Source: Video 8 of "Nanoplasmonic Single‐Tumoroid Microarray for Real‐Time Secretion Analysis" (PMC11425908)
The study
The authors place single human colorectal cancer tumoroids in open-top PDMS microwells on a gold nanohole-array sensor, and record VEGF-A secretion (spectroscopy) and tumoroid appearance (bright field) together, under normoxia, hypoxia (1% oxygen), or hypoxia after actinomycin D pre-treatment.

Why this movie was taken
It is one of a set with one example per tumoroid type and condition. By its caption number, this is a tumoroid from patient NW under hypoxia without drug; the frames do not name sample or treatment, so this is not certain. Label-free bright field, 10× objective, cropped to one microwell unit: a central tumoroid well, joined on each side by a micropillar channel to a smaller detection well. The pale vertical strip over the left detection well is probably the spectrometer slit. There is no fluorescent marker. Images about every 10 min; printed clock 0 to 21.04 h. Scale bar 100 µm.

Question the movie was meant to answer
How do the size, shape and position of a single tumoroid behave over time in this condition?

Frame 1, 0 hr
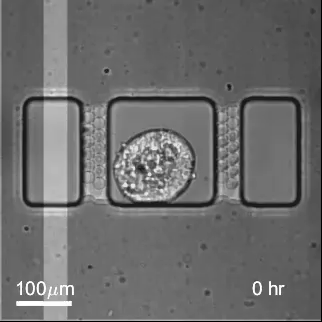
A single colorectal cancer tumoroid, a patient-derived ball of tumour epithelial cells, sits alone in its well. In such tumoroids, cell-cell junctions typically hold the cells together, often around one or more lumens, while pumping of ions and water, division and cell loss set the overall volume. If this is the hypoxic, drug-free case its caption number suggests, 1% oxygen should slow HIF-α degradation and raise VEGF-A transcription. Secreted VEGF-A would then diffuse between the micropillars, which hold the tumoroid back, to the sensor in the side wells. Bright field cannot show VEGF-A, so the movie tests whether the tissue producing it stays intact, grows, shrinks or moves.

At the start the tumoroid is compact and cohesive, roughly 145 by 135 µm in a well about 190 µm wide. Its smooth, continuous outline suggests a sealed outer layer of cells, and it flattens slightly where it rests against one wall. The mottled interior comes from light scattered by many overlapping cells, perhaps with debris or small lumens; no single large cavity is evident. A few small bodies at the margin may be shed cells or blebs, but neither side well contains visible cells, so the tumoroid is not disintegrating.

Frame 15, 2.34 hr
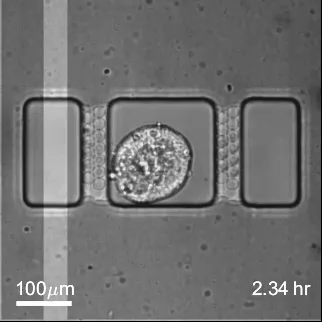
The tumoroid stays whole but changes posture, first slowly and then in one quick roll. Little changes in the first hour. It then turns about 4° and slides roughly 5 µm toward the side channel, with its flattened base still on the lower wall. Between 2.17 and 2.34 h the base narrows to a small contact, the top rises about 5 µm, and most of the interior pattern is replaced, although the well stays equally sharp and the tissue hardly moves sideways. That favours an out-of-plane roll of the whole ball. The bright body on the channel side and a small body on the opposite margin barely move, as expected if the roll axis runs roughly between them. Actomyosin tension across the joined outer cells could add some rounding, but would not swap the interior view so fast. Projected size stays close to its starting value, so there is no clear growth or swelling.

The bright body appears at the channel-side margin by 1.5 h. Small rounded, ring-like bodies line the upper rim at 2.34 h, when the roll happens, so it probably carried them into view. They could be rounded or extruding cells, blebs or vacuoles; bright field cannot separate division from death. The continuous outline and clear side wells argue against wider breakup.

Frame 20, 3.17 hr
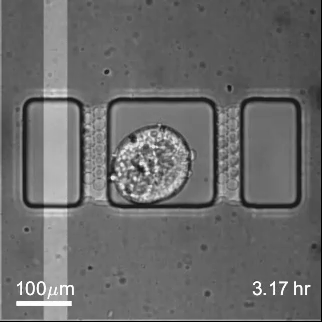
The tumoroid's outer layer appears to push out a cell, or a large bleb, and stay sealed. At 2.34 h a ring-like body sits just inside the rim on the side facing the open well. The rim there bulges by 2.51 h and protrudes most at about 2.67 h. From 2.84 h a pale cap, roughly 10 by 20 µm, remains attached outside a restored dark outline. In other epithelia, neighbours squeeze out a dying or crowded cell with an actomyosin ring and close beneath it; the speed and size here fit, but bright field cannot show whether the cell is alive or confirm hypoxia as the cause.

Landmarks on the top rim and the bright channel-side body hold their places, so the earlier shift has largely stopped and rolling is unlikely to explain the bulge. A ring-like body on the upper rim progressively darkens, possibly a condensing cell or a change in focus. The tumoroid's overall size is unchanged, so this is local cell turnover or blebbing, not breakup.

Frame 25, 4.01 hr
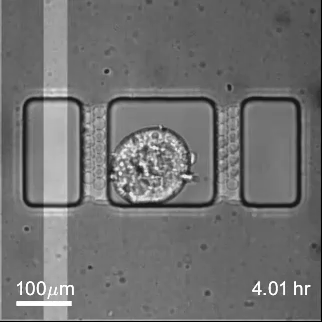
The tumoroid appears to expel material through a narrow site in its outer layer, below the earlier pale cap. A small body marks this part of the rim at 3.17 h. A highly refractile bar appears just inside it by 3.34 h, crosses the outline by 3.51 h, and by 4.01 h ends in a darker tip nearly 20 µm outside. This could be a dying cell squeezed through a tight gap, or mucus and debris escaping from a small lumen; debris settling on top is less likely, given the stepwise outward extension. The tumoroid stays about 140 µm across, so no large cavity has drained.

The earlier pale cap remains attached. The body that darkened on the upper rim now fades, favouring a focus or position change over lasting condensation. The tumoroid also settles back against the lower wall, its contact broadening most by 4.01 h, so its earlier rounding was reversible, probably through slight movement or relaxing surface tension.

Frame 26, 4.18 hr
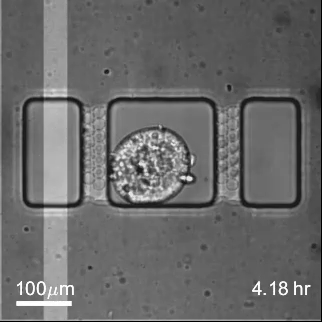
The material leaving the tumoroid draws together into a compact body that stays attached at the rim. At 4.01 h it was a thin bar with a diffuse, darker tip. Ten minutes later it has two bright lobes joined at a narrow waist, and a sharp dark outline surrounds the outer lobe. Its tip has pulled back by about 5 µm and now lies some 15 µm beyond the rim. This smooth, bounded shape weakens the earlier idea of loose mucus or debris and favours a cell or membrane-bound fragment, rounding up under its own cortical tension after squeezing through a tight gap. The waist may mark where neighbouring cells grip it. Part of the sharpening could come from the body tilting into focus, and bright field cannot show whether it is dying.

The earlier pale cap remains attached just above, and the tumoroid keeps its size, outline and wall contact, so the loss is still confined to this side of the outer layer.

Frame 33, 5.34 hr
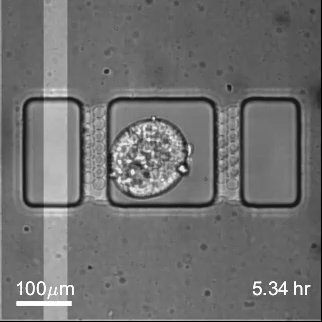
The tumoroid swings away from the lower wall as one cohesive body. Its upper rim marker moves toward the channel, the pale cap and expelled body on the open-well side rise together by nearly 20 µm, and the channel-side contact barely moves. This fits a turn of about 7° around that contact, where adhesion or friction may hold the outer cells. Lower-wall contact narrows early, and a clear gap appears by 5.34 h. The posture is again reversible, probably through fluid drift or uneven surface tension; a directed crawl is not evident. Size stays near 140 µm, so there is no clear growth or shrinkage.

The body at the rim continues to round up: its two lobes shorten by 4.68 h and form one compact, dark-edged body by 5.01 h, protruding only about 5–7 µm. This fits a cell or fragment contracting under cortical tension, though tilting could add to the shortening. The body has not detached, so the earlier expulsion was incomplete.

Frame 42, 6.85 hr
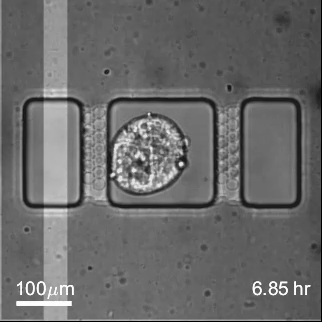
The tumoroid rocks on its channel-side contact. It lifts away from the lower wall by 5.84 h, falls back at 6.34 h, then lifts further by 6.85 h. The contact stays put while the rim landmarks turn about 5° around it in the same sense as before, so adhesion, friction or confinement probably pins cells there. This reversal fits fluid drift or fluctuating tissue tension better than steady migration. The channel-side margin also flattens slightly against its wall. With the tumoroid about 135 by 145 µm, this looks like a shape change without clear growth or shrinkage.

The expelled body becomes a compact bright bead in a dark surround, still barely beyond the rim, which continues the rounding seen earlier. The pale cap turns fainter, perhaps by losing dense contents or tilting out of focus. A darker interior patch gains bright borders, possibly cell boundaries or a small lumen, but rocking alone could expose a different optical plane. The outer layer remains continuous.

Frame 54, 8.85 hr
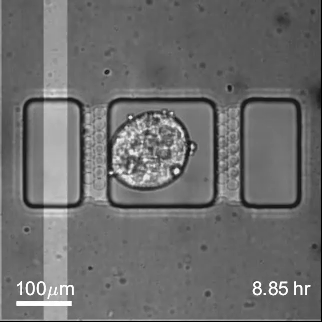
The tumoroid turns in its well as one cohesive body, reversing its earlier sense of rotation. For the first 80 minutes it mostly rocks and lifts a little further from the lower wall. After about 8.2 h, and fastest in the last 20 minutes, its upper rim bodies move toward the open well while the pale cap and expelled bead sink, a turn of roughly 10–20°. The bright body at the channel wall hardly follows, so it may be stuck to the wall, which weakens my earlier view of a fixed tissue pivot. Fluid drift or uneven surface tension remain possible drivers.

Small bodies newly seen on the upper rim, and the rearranged interior, suggest some out-of-plane roll, though fresh shedding could contribute. The expelled bead now lies inside the outline, probably rolled over the surface rather than reabsorbed. The cap sharpens into a small cluster, so its earlier fading was probably a focus effect. At about 140 µm across, the tumoroid has neither grown nor broken up.

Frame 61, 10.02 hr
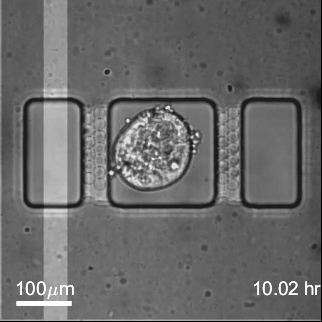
The tumoroid pulls its margin off the channel-side wall and swings back, reversing its last turn. It rocks little until about 9.85 h. Over the next ten minutes, the upper rim bodies shift toward the channel and the cap region rises roughly 15 µm. The bright body stays at the wall, with small bodies now lying between it and the rim. This supports debris stuck to the wall, perhaps a weak tether, rather than a firm tissue anchor. The repeated reversals again favour drift or fluctuating tension over directed migration.

On the open-well side, new small bodies line the rim below the cap from about 9.2–9.35 h, forming a row nearly 50 µm long by 10.02 h. They could be blebs or fragments of dying cells, but the changing interior texture suggests that an out-of-plane roll exposed at least some of them. The tumoroid becomes slightly egg-shaped, about 141 by 146 µm. Its outline remains continuous, so any shedding is confined to the surface.

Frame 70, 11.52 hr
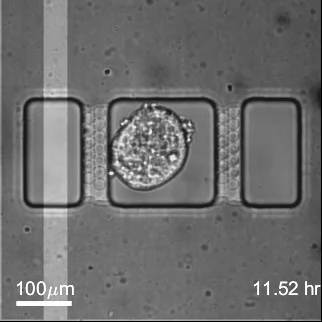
The tumoroid keeps turning in the same sense and settles back against the channel-side wall, as one cohesive mass. Most of the return comes in the first 20 minutes, when the cap cluster on the open-well side rises and then nearly stops. The upper rim bodies drift on more slowly toward the channel, a turn of roughly 10–20° overall. The body on the wall stays still while the tissue slides past it, which further favours stuck debris over an anchor. The refractile bead inside the outline travels with the cap, so it is probably held on or in the tissue.

Between 11.02 and 11.35 h the interior texture rearranges, and a single body on the channel-facing upper rim becomes an elongated pair. An out-of-plane roll could reveal a second body, though blebbing or fresh shedding is possible. The adjoining upper margin looks straighter, perhaps from local tension or the new view.

Size is little changed, the outline is continuous and the rim clusters remain attached, so there is still no sign of clear growth or tissue breakup after 11.5 h.

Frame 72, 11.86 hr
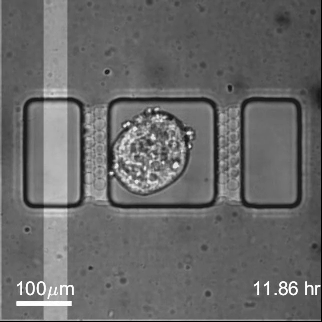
The tumoroid reverses again, sliding about 8 µm toward the lower wall while turning roughly 5° opposite to its last rotation. Most of this happens in the first 10 minutes. The upper rim bodies move toward the open well as the cap cluster sinks and the refractile bead drops about 14 µm with it. The body on the channel wall stays put while the tissue slips past, again favouring stuck debris. A quick shift followed by near-rest suggests weak adhesion yielding to fluid drift or uneven tension, rather than sustained migration.

Dark-centred, ring-like profiles become clearer inside, and the two groups on the upper rim stand out more from the outline. The rings could be individual cells, vacuoles or small lumens. Because they appear during the movement, a slight roll or focus change is more likely than new structures or fresh blebbing. The outer layer stays continuous, and the tissue keeps its size at about 137 by 150 µm without the attached bodies.

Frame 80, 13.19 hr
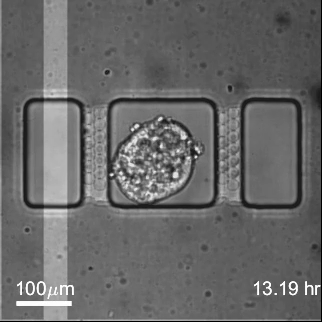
The tumoroid keeps turning in its latest direction and comes to rest against the lower wall again, still as one cohesive body. It moves little until about 12.4 h, then advances mainly between 12.4 and 12.7 h and in the last 10 minutes. Its lower margin travels roughly 16 µm as the upper rim bodies shift toward the open well and the cap cluster sinks about 24 µm, a turn of around 10°. Such bursts and pauses again suggest weak contacts that hold and slip under fluid drift or uneven tissue tension. The body on the channel wall hardly moves as the tissue slides past.

The cap and the refractile bead stay about 60 µm apart while turning together, so both are probably carried by the tissue. Dark patches replace some of the ring-like profiles inside, which fits a slight roll or focus change better than new lumens. At about 147 by 152 µm, possibly enlarged slightly by tilt, the tumoroid shows no clear growth, and its outer layer remains continuous.

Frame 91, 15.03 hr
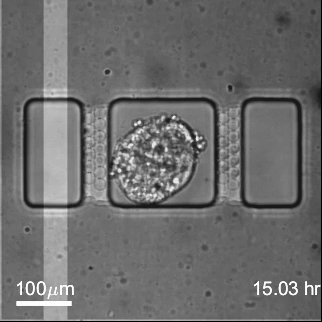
The tumoroid presses into its lower-wall contact while its upper side bulges upward and toward the channel, so the body becomes rounder instead of turning as a unit. The lower contact and the body on the channel wall barely move. The upper rim bodies rise roughly 6–8 µm, mostly after 14 h, and the straight channel-facing shoulder fills out. The projected size is now about 150 by 158 µm, a possible first sign of enlargement. Fluid uptake or relaxing surface tension could do this, but so could flattening or an out-of-plane roll, and bright field cannot give volume.

The bead moves about 10 µm toward the lower margin, mostly by 13.5 h, while the cap cluster climbs about 13 µm. Their separation grows from 60 to over 80 µm, so my earlier picture of both riding rigidly with the tissue no longer holds: cells are rearranging or the ball is rolling. A dark spot that sharpens near the centre from about 14 h, and another lower down by 14.7 h, could be condensed cells, small lumens or a new focal plane. The tissue remains cohesive.

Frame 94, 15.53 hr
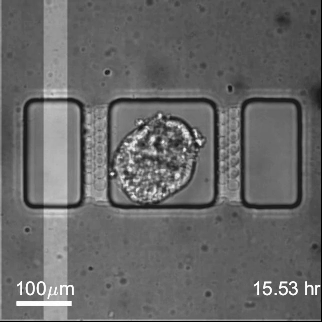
The tumoroid tightens its upper, channel-facing side while keeping its enlarged outline. The two groups of bodies on the upper rim draw about 10 µm closer together, mostly in the first 10 minutes, while the margin between them straightens and the channel side becomes smoother. Cortical actomyosin tension could shorten this stretch of the outer layer, but the interior texture changes at the same time, so an out-of-plane roll may bring the groups together only in projection.

The refractile bead rises about 9 µm, partly reversing its earlier fall, while the cap cluster moves little. The dark spot in the lower interior fades early, and new dark patches flank the central one. This favours a change of view over condensed, dying cells. The lower contact and wall body stay put. The projected area remains about 10% above its level at 5 to 9 h, so the larger size survives this change of view. That makes a single tilt a weaker explanation; flattening, swelling or growth remain possible, since bright field gives no height. The outline remains continuous.

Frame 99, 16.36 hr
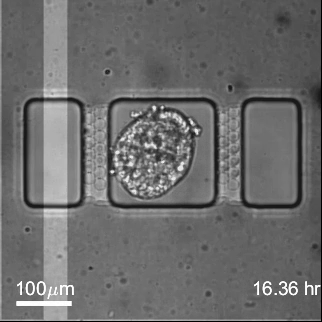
The tumoroid breaks free of the lower wall and rises as one cohesive body, turning slightly back toward the channel side. It rocks in place at first, lifts by about 4 µm near 16 h, and then rises about 9 µm between 16.2 and 16.36 h. In that last step its lower margin lifts about 8 µm, the upper rim bodies rise about 10 µm and shift toward the channel, and the cap cluster climbs about 15 µm. The net turn is only about 5°, so this is more a lift than a rotation, while the body on the wall barely moves. A weak contact that holds and then slips under fluid drift or uneven tissue tension would fit.

The cap and bead stay about 75 µm apart, and the two upper rim groups keep their spacing, so little further rearrangement is evident at the surface. The interior changes earlier: the central dark spot fades and a bright patch emerges by about 16 h, before the main lift. A slight roll or focus change is likelier than a new lumen or cell death. The projected area is now about 15% above its level at 5 to 9 h and has kept rising while the tissue changed posture, so slow enlargement is likelier than before, by flattening, swelling or growth. The outline remains continuous.

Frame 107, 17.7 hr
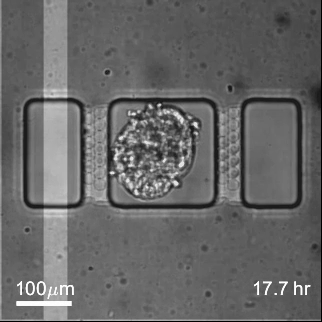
The tumoroid's outer layer contracts or folds near its lower end and pushes out a new small body there, while the rest of the tissue barely moves. Until about 17.2 h it only drifts a few micrometres, and the lower open-well margin straightens slightly. By 17.53 h a refractile body roughly 12 µm across sits at this margin, well below the bead, and a crease sets off the lowest part of the tumoroid as a broad lobe. Both persist at 17.7 h. The upper rim bodies and bead shift by only about 5 µm, so rolling alone does not readily explain the change. An extruded cell or bleb beside a contracting stretch of epithelium fits better, though an out-of-plane fold could look similar.

On the cap cluster, one body becomes rounder and brighter from about 17.03 h, with a smaller one just below, suggesting blebbing or fragmentation, or a focus change. The lobe stays joined to the main mass and the side wells remain clear, so this is local remodelling or shedding rather than breakup.

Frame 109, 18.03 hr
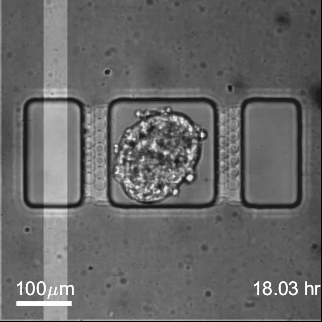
The tumoroid swings abruptly and rolls as one cohesive body, pulling off the channel-side wall and settling onto the lower wall. It barely moves until 17.87 h. In the next ten minutes the cap sinks about 24 µm and the upper rim bodies shift 12–16 µm toward the open well, a turn of roughly 8–10° that reverses the last one. Most of the interior pattern changes too, while the well stays equally sharp, so the tissue has also rolled out of plane. A mechanical disturbance or fluid drift could move it this fast; a weak contact giving way under tissue tension is another possibility.

The newer lower body seems to be carried along as a small sphere on the lower margin. The bead probably now protrudes as a bright sphere beyond the outline, brought to the edge by the roll, though the changed view makes that identity uncertain. The body on the channel wall is no longer seen at its long-held spot; the tissue may have pulled it away, or it may lie out of focus. The crease becomes less distinct, so the fold may be relaxing or tilted away. The outer layer stays continuous, and the projected area remains about a fifth above its level at 5 to 9 h.

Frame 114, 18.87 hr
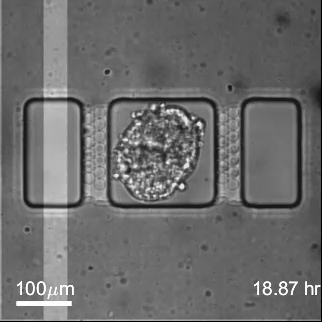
The tumoroid returns within ten minutes to the posture it held before the last swing, then moves off the channel wall at the end. By 18.2 h the cap, upper rim, interior pattern and newer lower body are back within about 1 µm and 1° of their places at 17.87 h, so the swing was a brief, reversible excursion. Such an exact return suggests a passive push and recoil, or a tether, better than crawling. The body on the channel wall is back in its old spot too, so it was not lost.

The tissue then almost rests until 18.7 h. In the last ten minutes it slides about 6 µm off the channel wall toward the open well, without turning, and this time the wall body moves with it. That body is therefore attached to the tissue, at least now, rather than fixed debris. The bead is again a bright spot just inside the outline, which supports a temporary roll over further extrusion.

A bright line edged by a dark band, about 45 µm long, sharpens across the interior and persists. It could be a cleft between cell groups or a collapsed lumen brought into focus. Tiny bodies below the cap may be blebs. The outline is longer, about 150 by 173 µm, and its area is about a fifth above that at 5 to 9 h, which flattening, swelling or growth could produce.

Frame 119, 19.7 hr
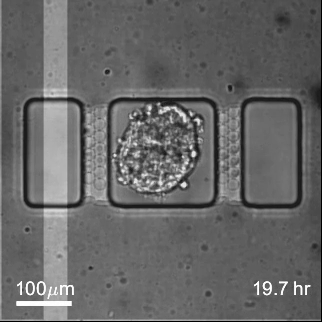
The tumoroid draws in its lower pole and becomes rounder, while much of its upper surface stays in place. Until 19.37 h it turns only a few degrees and drifts a little further from the channel wall, leaving a narrow gap where small bodies stand out along that margin. By 19.7 h the lower margin has risen about 14 µm, mostly in the first ten minutes, and the projected length falls from about 172 to 161 µm. Its projected area changes little and stays about a fifth above that at 5 to 9 h, so the shortening is a change of shape or view rather than loss of the gained size. Cortical actomyosin contraction could pull in the pole, but the interior texture changes with it, so an out-of-plane roll is also possible.

Faint granular material remains beyond the withdrawn margin, perhaps cell fragments, mucus or retraction strands, though it could be tissue out of focus. The cap and the projecting lower body barely move, yet the bead climbs about 25 µm, widening its gap from the lower body from roughly 36 to 59 µm. They no longer keep a fixed spacing, through local remodelling or roll. The bright-and-dark line inside becomes less distinct, making a focus-dependent cleft more likely than a newly formed lumen. The tissue remains cohesive.

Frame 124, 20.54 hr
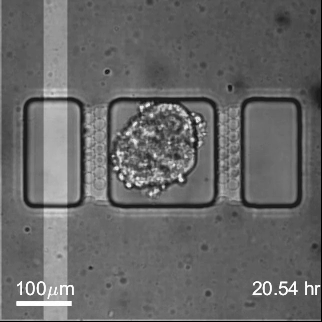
The tumoroid rolls toward a new view, lifting its lower pole and the loosely attached material on it while its upper rim stays against the upper wall. It is nearly still until 20.04 h. Between 20.2 and 20.37 h the lower margin and the cluster below it rise together by roughly 10 µm, and the cluster, now about 25 µm wide, resolves into rounded bodies. This weakens my earlier suggestion of retraction strands and favours shed cells or fragments held at the surface, though better focus may explain their clarity.

The change is not a simple turn. Most of the interior pattern is replaced while the well stays equally sharp, the bead dims, and the internal bright line tilts, then fades. The left group on the upper rim slides down the channel-facing shoulder while its neighbour stays high, briefly leaving a notch that flattens by 20.54 h. An out-of-plane roll fits best; local cortical contraction could add to it. The tissue also closes its gap to the channel wall. Bodies crowd near the cap and lower channel-side rim, suggesting surface shedding or newly exposed cells. The main mass stays together, but its margin is now knobbly, and its projection remains clearly larger than in the early hours.

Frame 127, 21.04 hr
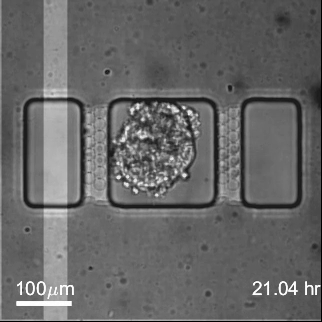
The tumoroid turns about 10° back toward the channel, mostly between 20.7 and 20.87 h, then nearly rests. The cap rises, the upper rim group slides toward the channel, and the lower channel-side bodies sink about 16 µm, a coherent turn that again fits weak contacts slipping. The lower pole also re-extends until its margin meets the attached cluster, so the earlier drawing-in was reversible, which favours tilt or roll over lasting contraction. The open-well flank straightens as the cap presses closer to it.

Over 21 h the tissue stays one mass that turns back and forth. Its centre ends about 30 µm nearer the upper wall than it began, through lifts, falls and slips rather than steady travel. Its surface becomes rougher with attached bodies, probably shed cells, fragments or blebs. Its projection grows from roughly 145 by 135 to 148 by 160 µm, with most of the gain between about 12 and 17.7 h and little after that; flattening, swelling or growth could each contribute. Clear side wells rule out obvious breakup; VEGF-A secretion remains invisible here.

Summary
A tumoroid holds together through cell-cell junctions, while cortical tension, fluid pumping, division and cell loss set its shape and size. The supplement lists this movie as the NW tumoroid under hypoxia; HIF signalling should then raise VEGF-A, which bright field cannot show. At 0 h the tissue is a smooth, compact ball of about 145 by 135 µm, resting on the lower wall. Between 2.5 and 5.3 h its outer layer appears to push out two bodies, probably cells or blebs, which stay attached. From about 5 to 13 h it mainly rocks and turns in short bursts separated by rest, while more bodies appear on its rim. Its projection holds steady until about 11.9 h, rises by about a fifth by 17.7 h and then levels off. A crease sets off its lower end by 17.4–17.7 h. By 21.04 h the surface is knobbly and the smooth dark rim persists mainly on the open-well flank. The main mass remains together.

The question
The movie answers this partly. Position: the tumoroid turns back and forth and never leaves its well, but its centre ends about 30 µm nearer the upper wall (0, 5.34 and 21.04 h). It moves by lifts and falls, so directed crawling is not shown. Shape: a smooth ball becomes longer and rough-surfaced (0, 11.86, 17.7 and 21.04 h). Size: the projected area grows about 20%, through several changes of posture, which makes a single tilt unlikely; one view cannot separate growth from swelling or flattening. The paper's normoxia example from the same patient also roughens and enlarges by roughly 10–15%, so these changes cannot be tied to hypoxia from one tumoroid each.

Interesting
1. The outer layer appears to expel a body stepwise from 3.34 h, which rounds up by 5.34 h without detaching. The rest of the tissue hardly moves during the expulsion, so rolling does not explain it. This could be incomplete extrusion of a dying cell. Confidence is moderate for expulsion, low for death. Membrane, actin and caspase-3/7 reporters with confocal imaging would test it.

2. The tumoroid often rests for an hour or more, then turns 4–9° or lifts about 10 µm within 10–20 minutes (12.5, 16.3, 18.0 and 20.8 h). About a sixth of the ten-minute steps carry nearly half of all the turning, and some steps (2.3, 18.0 and 20.3 h) include an out-of-plane roll. At 18.03 h it swings away and by 18.2 h is back within about 1 µm, which looks more like a passive push and recoil than crawling. Mammary organoid branches in collagen reverse direction by collective cell migration about every 108 min (PMC10903482), so active motion stays possible. Confidence is high for the bursts, low for their cause. Fixed tumoroids, tracer beads and myosin inhibition would separate drift from active force.

3. The surface roughens as the projection enlarges (11.86 to 21.04 h). Outer cells may be loosening, blebbing or dying, although roll exposes some existing bodies. Confidence is moderate for roughening and for a larger projection, low for mechanism. E-cadherin imaging, annexin V with a viability dye, and z-stacks in matched normoxic and hypoxic tumoroids would test this.

